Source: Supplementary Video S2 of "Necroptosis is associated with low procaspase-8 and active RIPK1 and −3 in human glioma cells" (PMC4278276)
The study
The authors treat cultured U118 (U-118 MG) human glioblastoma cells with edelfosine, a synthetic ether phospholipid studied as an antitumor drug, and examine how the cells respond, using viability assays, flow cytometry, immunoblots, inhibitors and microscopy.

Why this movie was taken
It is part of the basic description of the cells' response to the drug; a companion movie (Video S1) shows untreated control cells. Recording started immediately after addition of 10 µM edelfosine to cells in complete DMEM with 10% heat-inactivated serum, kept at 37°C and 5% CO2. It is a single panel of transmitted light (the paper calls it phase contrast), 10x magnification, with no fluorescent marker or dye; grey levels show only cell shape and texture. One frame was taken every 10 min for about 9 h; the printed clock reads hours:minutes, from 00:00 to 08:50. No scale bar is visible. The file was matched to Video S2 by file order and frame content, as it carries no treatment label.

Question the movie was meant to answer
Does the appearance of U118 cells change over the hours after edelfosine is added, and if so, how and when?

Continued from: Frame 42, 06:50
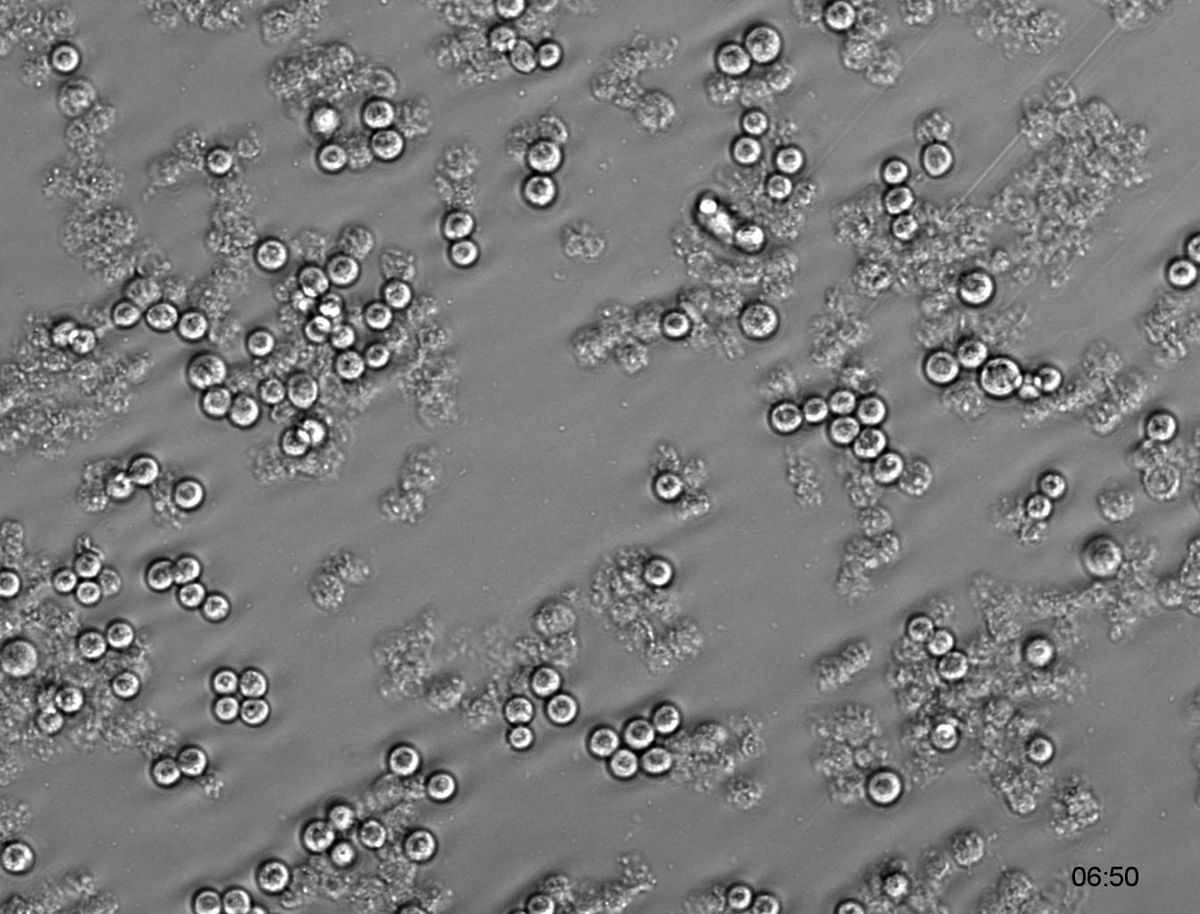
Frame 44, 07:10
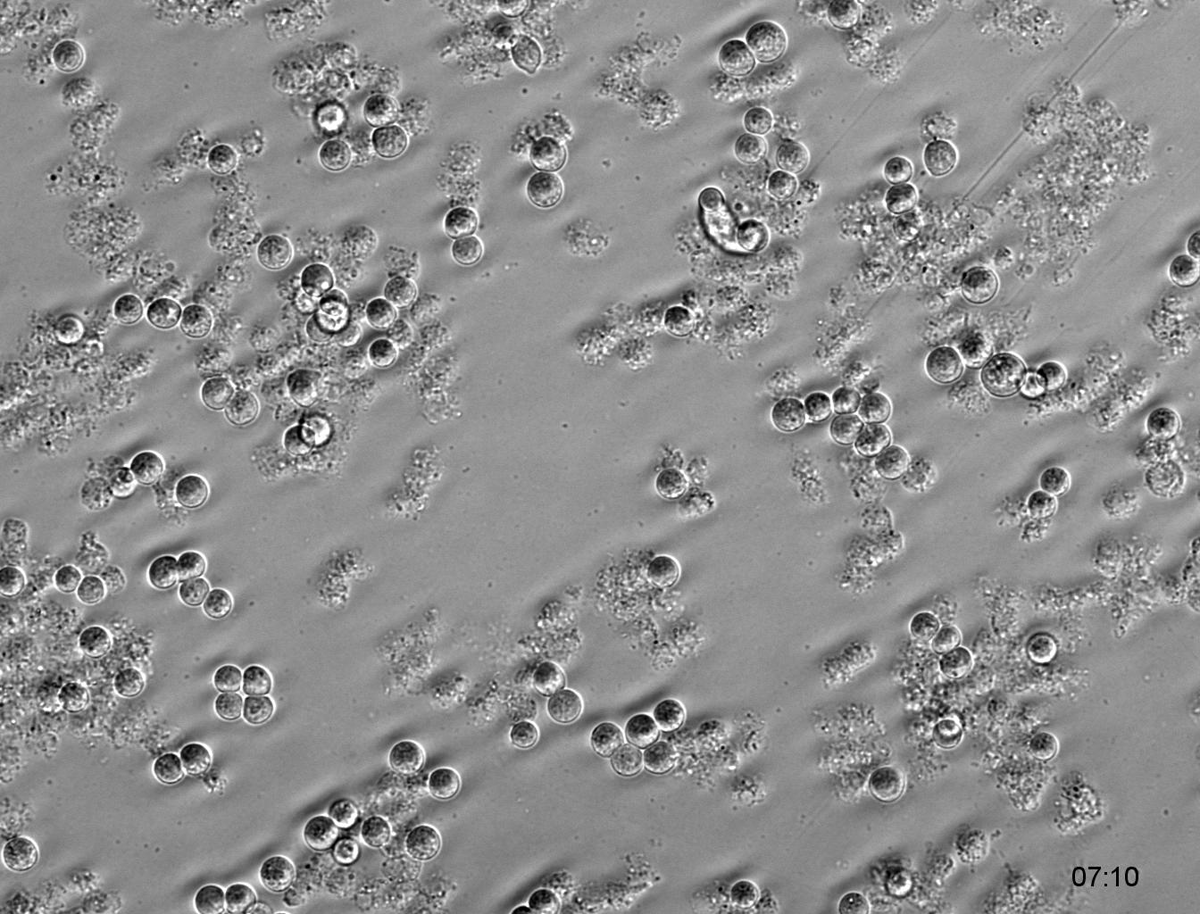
The U118 cells keep rupturing at the raised pace. By 07:00 the largest cell in the arched chain on the left, its small neighbour to the right, and two large pale cells at opposite sides of the field have become granular remains. By 07:10 the large cell below the former dome, a round cell inside the left cluster, and one member each of the small groups at lower left and lower centre have followed. Most lose their edge within one step without visible shrinkage or budding, so membrane failure still fits best. Pale cells are prominent among the losses, but sharp-edged cells fail too, so pallor remains an unreliable warning.

The former dome bends from a rod into a curve that wraps around its still-intact neighbour; the round outline at that end is largely the neighbour itself. At the opposite end a smooth, rounded cap swells out of the body. Rolling or tilting of a rigid body would not do this, so a weakened, deformable cortex that lets a bleb form gains support. One cell near the top becomes pointed, perhaps through similar deformation.

The isolated quartet still persists. The survivors' darker interiors and apparent enlargement at 07:10 reflect refocusing.

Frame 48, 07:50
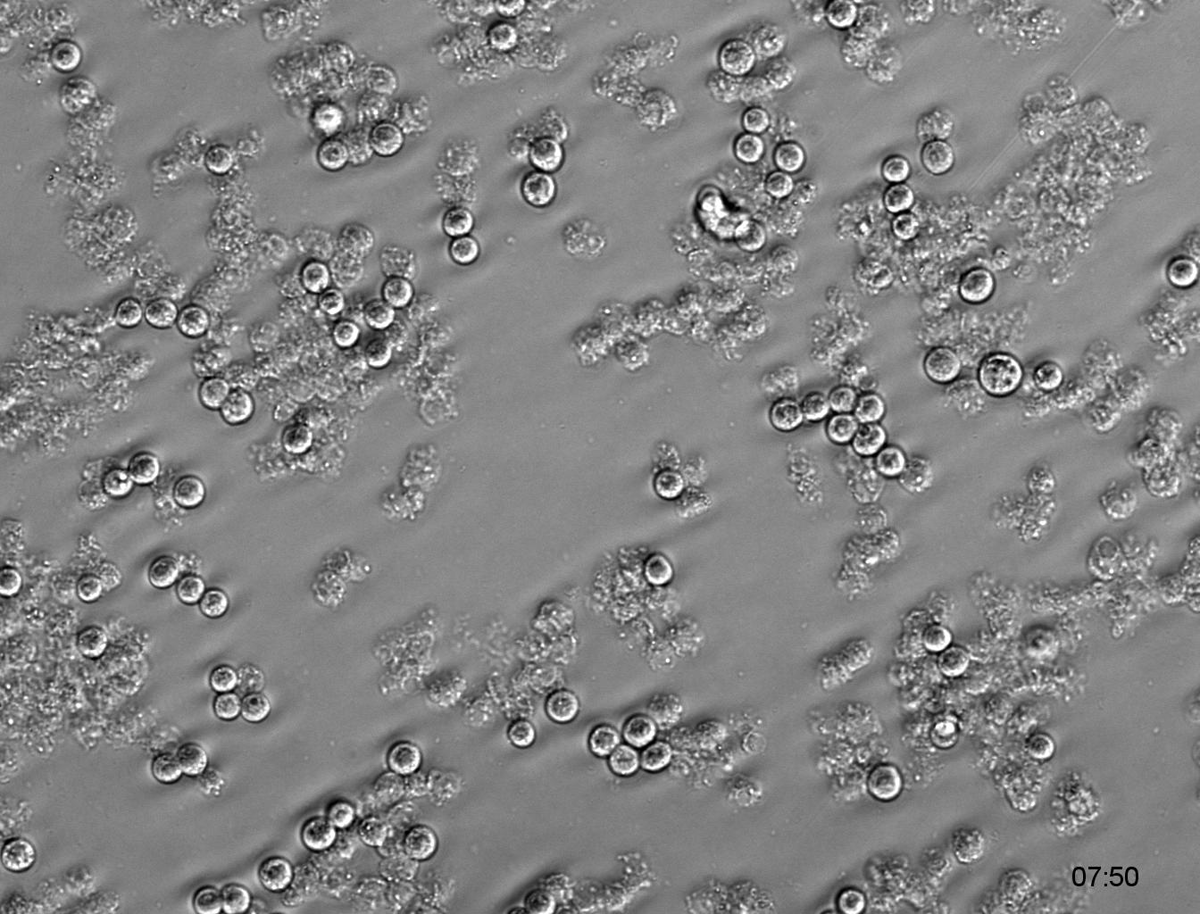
The U118 cells that had held out longest are now rupturing too. The isolated quartet is whole at 07:40, but by 07:50 its upper-right cell is a granular ghost of similar size while three sharp-edged partners remain. With no older debris touching it, this cell probably reached its own limit late, so the quartet's tolerance meant delay, not lasting protection.

Elsewhere, a chain of four at left loses one member by 07:20, a pair at right becomes residue by 07:30, and the larger cell of an upper pair fails by 07:50. Visible shrinkage or budding still does not precede these losses.

Two bright spheres above the left cluster disappear by 07:30, exposing cells beneath. They probably detached, settled or ruptured, which supports their having lain above the layer. The former dome shortens from a hook into a compact, lumpy body, consistent with a failing cortex. The survivors' smaller, bright-centred look at 07:50 is refocusing; bright spots in one large cell might be vacuoles.

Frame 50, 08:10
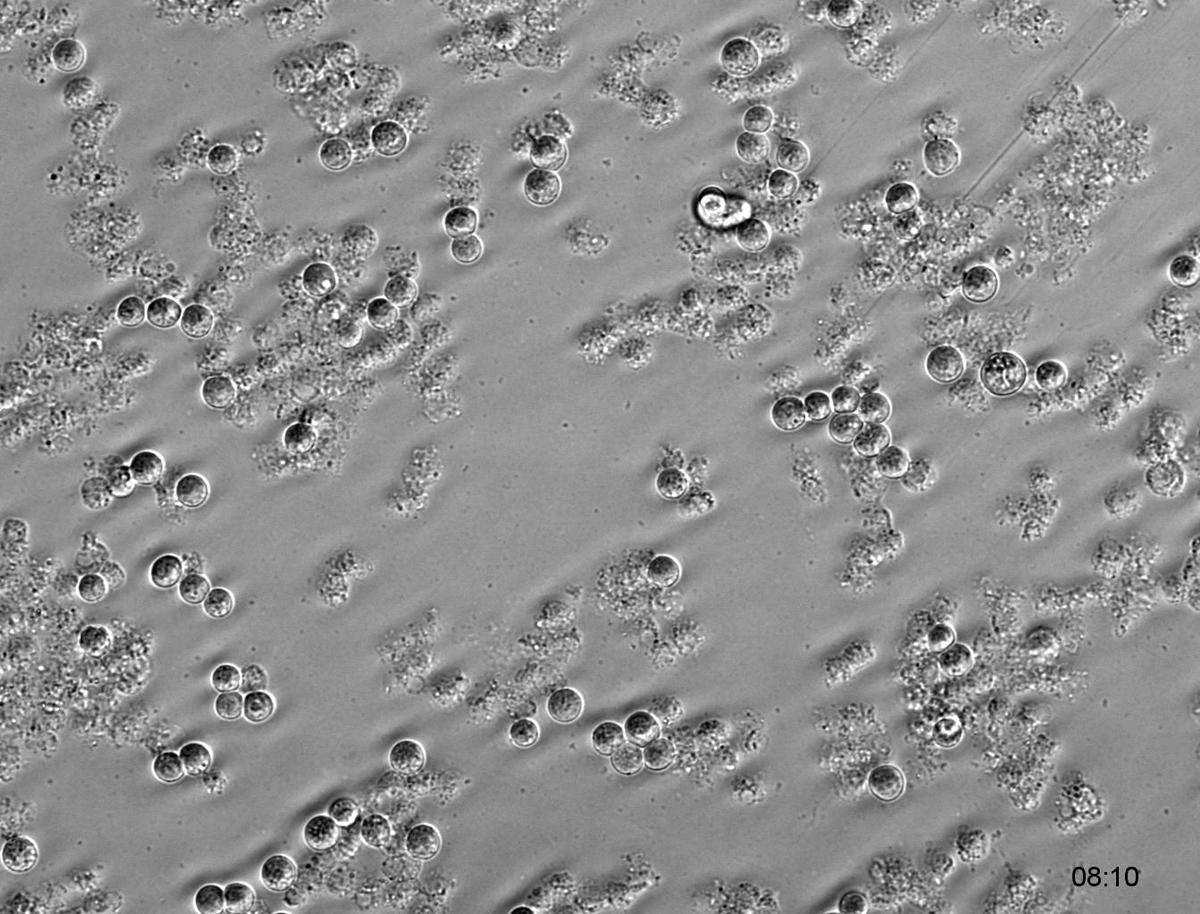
The U118 cells keep rupturing at scattered sites, so the late wave of lysis continues without taking every survivor. By 08:00 the lower-right cell of a pair in the left cluster and a solitary cell amid debris at lower right have lost their boundaries. By 08:10 two small cells within that left cluster and a round cell near the top have become granular remains, while a third small cell in the cluster is pale with only part of its outline left. In a stack of three at upper right, the lowest becomes ragged, and the top one, sharp-edged at 08:00, is a small granular patch by 08:10, so it ruptured in place. No shrinkage or budding is visible beforehand, which still favours necrotic membrane failure.

The large spotted cell keeps a sharp outline and shows discrete inclusions in both focal settings, strengthening the case for vacuoles. The former dome compacts into a smoother, ring-and-lobe body; the cap at one end is now small, perhaps because a bleb has retracted. Three quartet cells and the seven-cell chain persist; their paler rims and darker interiors reflect refocusing.

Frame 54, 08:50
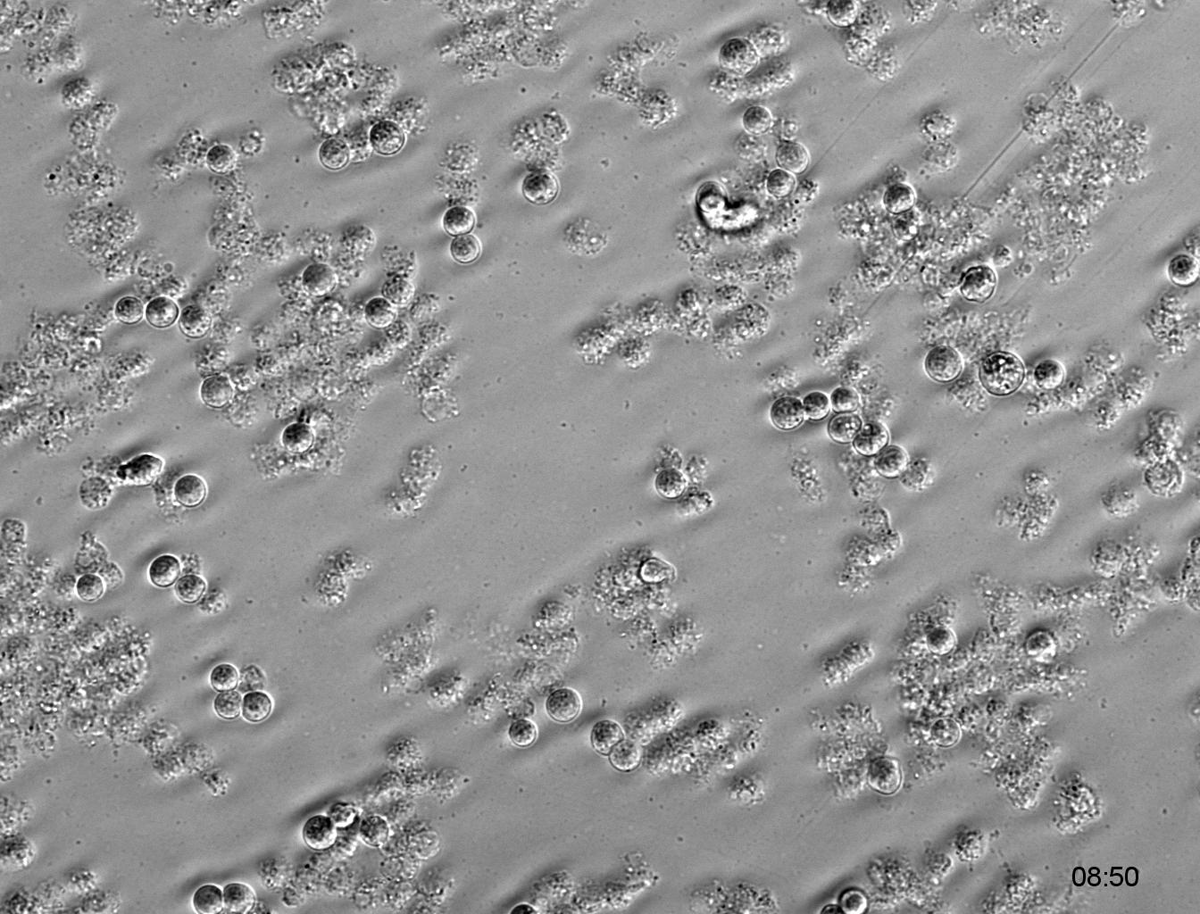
The U118 cells keep dying mainly by rupture to the end of the recording. The seven-cell chain loses one member by 08:20 while the other six keep sharp borders, and a nearby single cell becomes a ghost over the same step. Both cells of a lower-left pair are residue by 08:30, and the cell touching the former dome is gone by 08:40. Visible shrinkage or budding still does not precede most losses, so necrotic membrane failure remains the best reading.

The former dome swells out a rounded cap again by 08:30 and ends as a curved, lumpy body. A bulge that appears, subsides and returns at the same end fits continued blebbing of a weakened cortex. A cell left of the field's centre also elongates, probably for similar reasons.

Two quartet cells stay sharp and one remains a ghost; the fourth turns uniformly granular at 08:50, with its nucleus lost and its edge fading, and is probably starting to rupture. The large spotted cell still holds its outline. Overall, early rounding gave way to lysis from about 01:20. The untreated culture, filmed for the same time, shows no comparable lysis and grows more crowded, so edelfosine is the likely cause; the molecular death pathway remains unresolved.

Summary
U118 glioblastoma cells stay spread by anchoring actin-supported protrusions to the dish, and stay alive by keeping the plasma membrane sealed. Here attachment weakened first, then membranes failed. At 00:00 the culture was already mostly rounded, as was the untreated one, with a minority of pointed or spread cells. Most of these retracted by 01:40, although a few kept processes beyond 03:20.

From about 01:20, scattered cells lost their sharp boundary within roughly one 10-minute step and became granular ghosts, often near their former size. Losses were fastest between about 02:40 and 04:00, continued one by one, and rose again around 06:40–07:10. An approximate count of sharply outlined cells falls by about a third from 01:40 to 04:30 and to about one in five by 08:50. In the untreated culture the same count rises by roughly a third to a half.

Shrinkage or budding rarely preceded collapse, so necrotic membrane rupture is the best reading. One cell that blebbed from 01:00 smoothed by 02:50 and was granular remains by 03:30. Edelfosine is known to disturb membranes and stress organelles, but the movie cannot show which target failed. Neighbours often died hours apart, probably because their uptake or tolerance differed.

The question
Yes, the cells' appearance changes profoundly. Remaining protrusions retract mainly between 00:00 and 01:40, rupture begins near 01:20, and granular remains are widespread at 03:20. The frames at 05:30 and 06:50 show progressive loss, and 08:50 shows few intact cells.

The movie answers how and when appearance changes clearly. The untreated movie makes the cause much clearer: those cells start equally rounded, keep some pointed shapes, become more crowded and show no comparable lysis. The remaining limits are that the file has no treatment label, each condition is one field, and handling during drug addition is not controlled. Necrotic morphology is well supported, but without a permeability dye or pathway inhibitor the movie cannot prove when membranes opened or distinguish regulated from direct lysis.

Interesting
First, touching cells die at very different times. The isolated quartet stays whole until 07:40, loses one member by 07:50, and a second looks to be failing at 08:50. Its cells may be sisters sharing tolerance, but their ancestry was not seen. I am confident of the delay, not its cause. Lineage tracking, labelled edelfosine and a permeability dye could compare uptake with death time; spatial statistics could test spread between neighbours.

Second, the initially broad cell domes, rounds by 05:30, then stretches into a narrower, bent body by 06:00 and repeatedly swells a cap at one end to 08:50. It may have a failing cortex that keeps blebbing. I am confident of the shape change and fairly confident that tilting alone cannot explain it, because the body is narrower than the earlier circle. Actin and membrane imaging, with myosin inhibition, would test this.

Third, one large cell contains discrete inclusions yet survives at 08:50. They may be vacuoles, suggesting that organelle stress need not cause prompt rupture. I am moderately confident they are real; endosome, lysosome and ER markers with a permeability dye would identify them.

